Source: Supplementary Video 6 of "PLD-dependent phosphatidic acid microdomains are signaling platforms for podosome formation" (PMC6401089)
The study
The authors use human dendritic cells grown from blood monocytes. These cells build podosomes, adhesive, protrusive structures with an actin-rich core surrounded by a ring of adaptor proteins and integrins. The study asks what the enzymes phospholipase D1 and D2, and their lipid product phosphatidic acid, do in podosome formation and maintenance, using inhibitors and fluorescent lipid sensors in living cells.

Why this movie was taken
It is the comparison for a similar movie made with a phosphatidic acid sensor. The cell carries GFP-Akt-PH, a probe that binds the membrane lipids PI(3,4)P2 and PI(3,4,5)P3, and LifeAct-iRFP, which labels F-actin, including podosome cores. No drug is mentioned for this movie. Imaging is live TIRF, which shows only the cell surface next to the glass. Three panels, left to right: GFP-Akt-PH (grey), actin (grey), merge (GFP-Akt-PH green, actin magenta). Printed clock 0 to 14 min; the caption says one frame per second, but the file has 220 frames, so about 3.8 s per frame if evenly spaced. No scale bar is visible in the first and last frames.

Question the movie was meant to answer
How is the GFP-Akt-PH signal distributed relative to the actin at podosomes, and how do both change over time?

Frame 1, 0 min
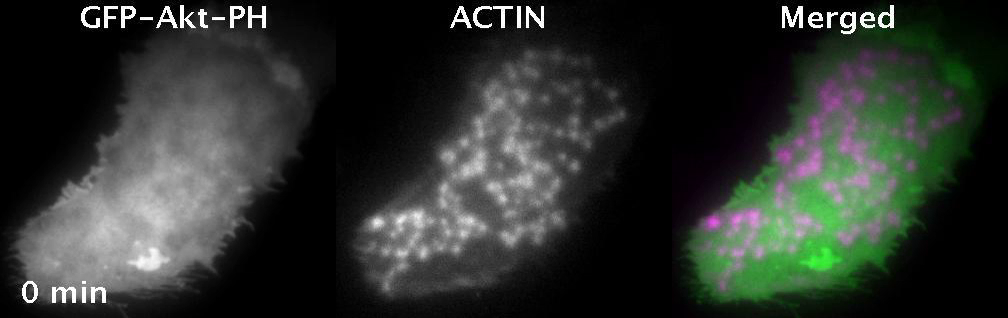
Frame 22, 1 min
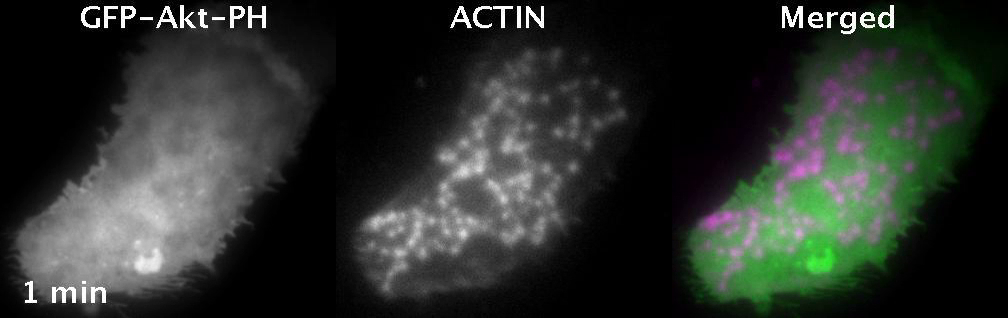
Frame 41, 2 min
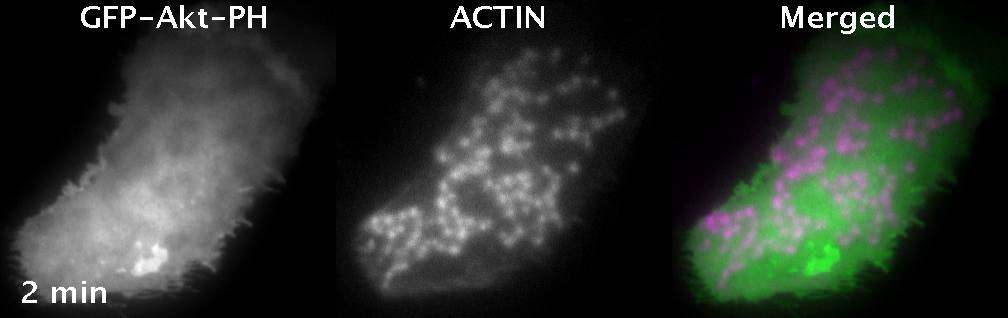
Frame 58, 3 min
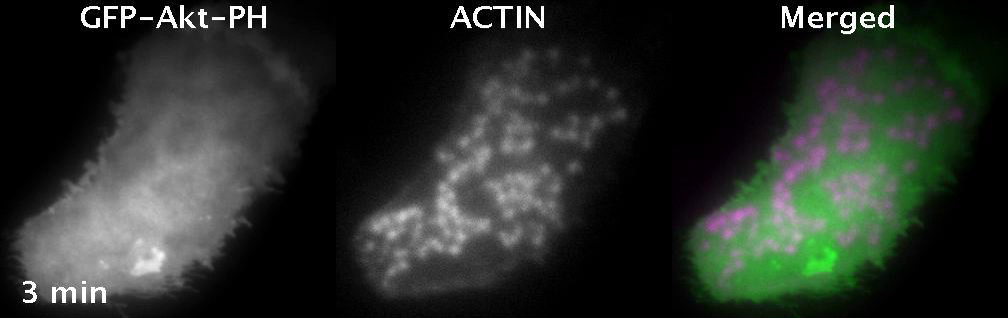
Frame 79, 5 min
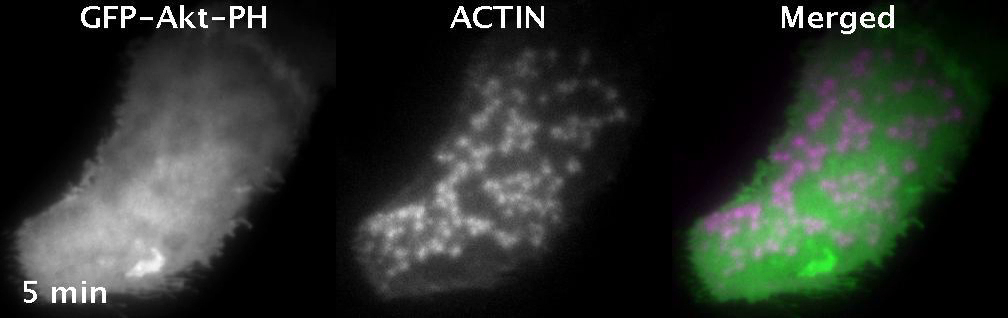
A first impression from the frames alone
Akt-PH-rich membrane site stays in one place for 14 min while refolding, with no clear LifeAct counterpart. Seen: the brightest Akt-PH feature stays at one site. It goes from lobed with satellite spots (about 0-4 min) to a compact streak (6-11 min), then a thin wavy line with a small hook beside it (13-14 min). LifeAct shows no matching structure. Established: PI(3,4,5)P3-rich ruffles and cups are usually actin-driven, and in other cells the lipid signal is lost after a cup closes. Inference: a long-lived, actin-poor site fits poorly with one macropinocytic cup. It could be a stable infolding or tubular membrane reservoir, a site of repeated uptake, a trapped fold against the glass, or a PI3-kinase domain. Without a membrane-only marker, extra membrane and extra lipid look the same.

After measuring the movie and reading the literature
Bright lipid-sensor patch may be folded membrane
In one dendritic cell, a bright patch of lipid sensor lasts 14 minutes with no matching actin structure; similar patches in two cells carrying a different lipid sensor suggest, but do not prove, that it is folded cell membrane rather than a special lipid signal.

What cannot be tested comes first: no movie here carries a neutral membrane marker, so whether the patch is more lipid or more membrane is inferred.

The observation itself holds, for one site in one cell. The brightest Akt-PH feature is present in 220 of 220 frames. It goes from a lobed sheet with satellites to a streak, then a thin wavy line with a small hook. Its centre moves less than 1 µm, its length grows from about 3 to 5 µm, its width falls from about 2 to 1 µm, and its excess brightness roughly halves, though its area first rises a little. Frame repeats and GFP fading do not explain this.

The actin claim holds within limits. LifeAct at the patch is no higher than at shifted placements of the same mask in 7 of 7 time blocks. A simulated 20% coat would have stood out in 7 of 7; a 10% coat in only 2 of 7. So 'no strong actin coat' is safe and 'actin-free' is not. A podosome core also appears near the hook late.

Other movies give an indirect test. All four that I opened carry a phosphatidic acid sensor. Two show similar patches. In Video 8 a flat marginal patch narrows to streaks, and its bright area already falls by about a quarter before drug, with no LifeAct excess over shifted placements in 7 of 7 blocks. Video 7 shows bright lobes and lacy folds, judged by eye. Videos 5 and 9 show only small edge features. Similar shapes under two sensors, in 3 of 5 cells, fit folded or doubled membrane near the glass. I put this at about 60%. The comparison is between cells, so lipid enrichment within a fold (15%) or a lipid domain without extra membrane (10%) remain. A single macropinocytic cup fits poorly with 14 minutes.

The paper prints the patch without comment: Fig 6b shows this cell, and Supplementary Fig S8 shows the Video 7 and 8 cells. Figs 6e,g and S7 average around podosomes only, and Fig 7 follows podosomes. The passages read never mention the structure.

The nearest paper I opened describes membrane reservoirs at the cell-substrate interface of fibroblasts, in actin-poor areas, resorbed within minutes. What is left is one unprovoked, longer-lived example, plus a caution: bright patches in lipid-sensor movies need a membrane reference before being called lipid signals. Co-imaging a CAAX marker and taking the ratio would decide.

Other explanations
1. Fold plus real PIP3/PI(3,4)P2 enrichment: about 15%. For: Akt-PH is enriched in macrophage ruffles imaged with a separate membrane marker (PMC8355319). Against: nothing here tests it. 2. PI3-kinase lipid domain without extra membrane: about 10%. For: brightest Akt-PH feature, and no membrane marker. Against: sharp fold-like outlines, and similar patches with GFP-PASS in 2 of 4 cells. 3. Probe aggregate, debris or membrane left by another cell: about 9%. For: Video 7 has sensor-bright material outside the cell. Against: flexible, continuous shape change and no visible neighbour here. 4. One macropinocytic cup or actin-driven ruffle: about 5%. Against: 14 min, no 20% actin coat, no closure seen. Open: a coat of 10% or less, and repeated small uptake; satellites and the hook come and go. 5. Focus, drift, bleaching or editing artefact: about 1%.

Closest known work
Nearest opened: PMC4490354 (passages). Same: excess plasma membrane stored in invaginations at the cell-substrate interface, in areas without actin fibres or adhesions; slow release gives accumulations at the cell edge. Differs: fibroblasts, provoked by stretch or osmotic change, 0.5-2 µm, resorbed in about 2-3 min, membrane marker used. Left as new: an unprovoked structure of about 3-5 µm lasting at least 14 min in one resting dendritic cell, if it is membrane. PMC8355319 (opened, passages): Akt-PH with a membrane marker in macrophage ruffles and macropinosomes; same probe and folded membrane, differs in active ruffles that close or recede. Abstracts only, not opened: PMC5813501, PMC7614961, PMC7616836 (PIP3 cups organised with actin); PMC8479871, PMC11079865 (PIP3 waves pinned by curvature, also without F-actin); PMC12293965 (Akt PH also binds proteins). The search covered only open papers' titles and abstracts.

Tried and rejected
A 61-pixel median background segmentation gave no output. A global 1.22x threshold gave 8-12% more LifeAct in the mask up to about frame 120; this is against my reading, but it disappears with a tighter mask and plane-fitted background. A 1.4x LifeAct ratio at the Video 8 patch likewise falls to 0.99-1.11 after plane fitting. Residual positives: LifeAct contrast up to +5.9% and correlation up to 0.17 in Video 6, and correlation up to 0.38 in Video 8; the Video 6 and Video 8 contrasts lie within the shifted-mask null, but I did not build a null for the correlations. Automatic Video 8 masks after frame 90 locked on the printed label, and Video 7 actin ratios are invalid because of clipped black; both discarded.

